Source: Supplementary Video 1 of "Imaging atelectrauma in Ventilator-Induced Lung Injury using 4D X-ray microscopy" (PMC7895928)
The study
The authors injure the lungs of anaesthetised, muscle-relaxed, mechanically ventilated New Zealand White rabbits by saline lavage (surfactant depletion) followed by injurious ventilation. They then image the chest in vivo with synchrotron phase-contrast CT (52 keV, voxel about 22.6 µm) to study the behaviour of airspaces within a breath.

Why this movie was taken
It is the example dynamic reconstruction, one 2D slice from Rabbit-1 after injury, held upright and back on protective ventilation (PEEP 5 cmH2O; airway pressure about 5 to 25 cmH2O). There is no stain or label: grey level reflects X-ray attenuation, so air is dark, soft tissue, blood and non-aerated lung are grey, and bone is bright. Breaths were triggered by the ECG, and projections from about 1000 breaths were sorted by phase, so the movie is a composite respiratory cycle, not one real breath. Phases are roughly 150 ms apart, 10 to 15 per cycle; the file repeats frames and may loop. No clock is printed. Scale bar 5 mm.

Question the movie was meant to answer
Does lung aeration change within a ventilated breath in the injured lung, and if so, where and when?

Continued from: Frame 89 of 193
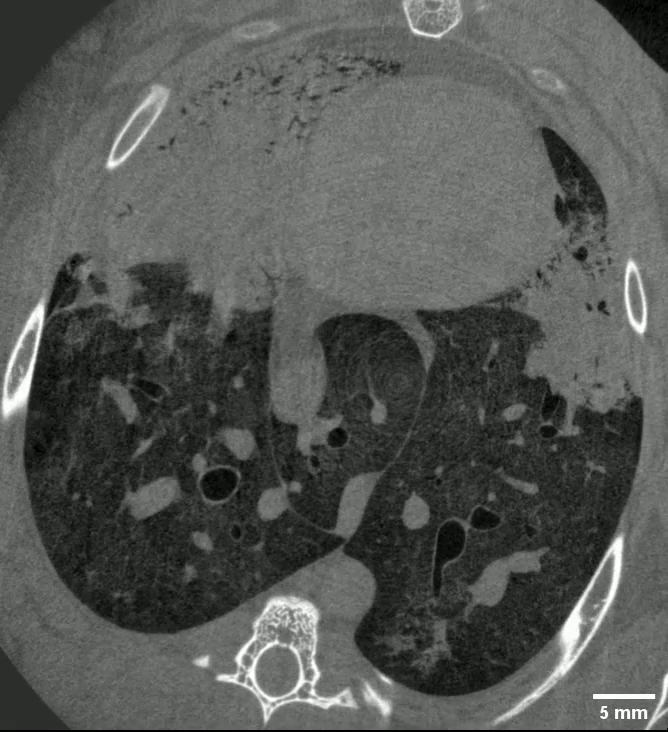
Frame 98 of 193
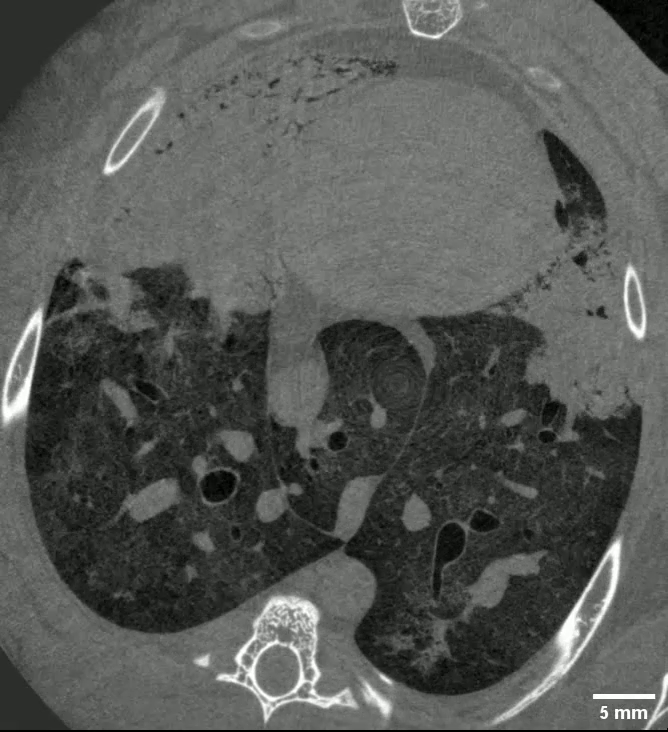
The lung reaches end-expiration: the ribs sink only a little further to their lowest position, while both dorsal lungs become greyer and more mottled. Neighbouring airspaces there are probably emptying unequally, with some closing or taking in fluid, yet most dorsal lung keeps its gas, as expected if PEEP and residual surfactant support it.

The heart completes another excursion. As its left and dorsal borders withdraw, the triangle broadens and the curved airway appears in the left core; both changes reverse when the heart enlarges again. Gas lines behind the sternum thicken only slightly with the contraction, then thin as the heart enlarges. The much larger filling there when contraction coincided with inflation therefore probably needed rising pressure too. Whether airways open briefly or merely shift into the slice is unclear.

With the heart enlarged at both ends, retrosternal gas finishes sparser and haze at the right aeration boundary denser, consistent with further emptying or closure. The paired airway lumens remain open within the airless left core.

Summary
In this surfactant-depleted lung, neighbouring regions differ in how much pressure they need to hold gas. Most dorsal lung stayed aerated throughout and mainly expanded and shrank, while much of the lung beside the heart stayed airless at low pressure. The composite breath has 12 distinct phases over about 48 frames (roughly 1.8 s); frame 50 already reproduces frame 1, so later cycles are loops, not repeats. Early inflation expanded open lung and gas branched through small airways (frames 1–14). Fine mottle then spread behind the sternum, between the left heart border and the ribs, and beside the vena cava (frames 17–22), consistent with gas reaching airspaces beyond the airways. Gas was lost from the next phase (frame 26), with no sustained plateau, leaving sparse pockets and lines by frame 41. The low point is frames 50–52. The left core stayed largely airless. The heart alternated between contracted and enlarged almost every phase, displacing marginal lung. The vena cava instead narrowed and widened with the breath, from about 4.8 to 3.3 mm, as expected if inflation raises thoracic pressure.

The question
Largely answered for this slice: aeration clearly changes within the composite breath. Dorsal lung gains gas, but the conspicuous gain and loss is at injured margins. Between the large left airway and the paired lumens, the gas share rises from about 2% to 41% at frame 22, then falls to 21% by frame 29 and 3% by frame 34, while the lumens stay recognisable. Gas behind the sternum rises about fivefold from frame 1 to frame 22 and increases even as the heart enlarges (frames 14–17). These favour true reopening and reclosing. The authors' companion map, covering the left lung, likewise concentrates margin recruitment in the two steps before peak and derecruitment in those after it; it also marks scattered recruitment in dorsal lung early in inflation. The heart-border triangle follows both pressure and heartbeat, and the curved right airway is weak evidence because it moves through the slice. One slice cannot distinguish alveolar closure from flooding, and the composite cannot show breath-to-breath variation.

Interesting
First, the heart may rhythmically deform unstable lung, adding strain beyond the ventilator's. The displacement is clear, as the triangle broadens and thins with the heart border; whether its airspaces open is uncertain. In mice, heartbeat expands lung beside the heart by amounts locally similar to ventilation (PMC5862895). With only about two phases per apparent beat, this movie cannot resolve the cardiac waveform; 10 ms phases synchronised to breath and ECG, as used in rats (PMC8942151), with tissue tracked in 3D, would test this.

Second, airways stay gas-filled inside the airless left core (frames 1, 41, 98), so these visible lumens are unlikely to be the obstruction, at least in this slice. Flooding, high alveolar opening pressure, or collapse or plugging of smaller or out-of-plane airways could explain it; small-airway collapse driven by lining fluid is reported in injured lungs (PMC13156363). I am fairly sure of the pattern but not its cause; stepwise recruitment with repeat CT, then histology of the same region, could separate these.

Third, airless lung is mainly ventral, although the rabbit is upright, so present gravity does not readily explain it. Earlier posture, lavage distribution or compression by the heart may contribute. This is speculative from one slice in one animal; whole-lung CT before and after lavage, with posture varied, would test it.

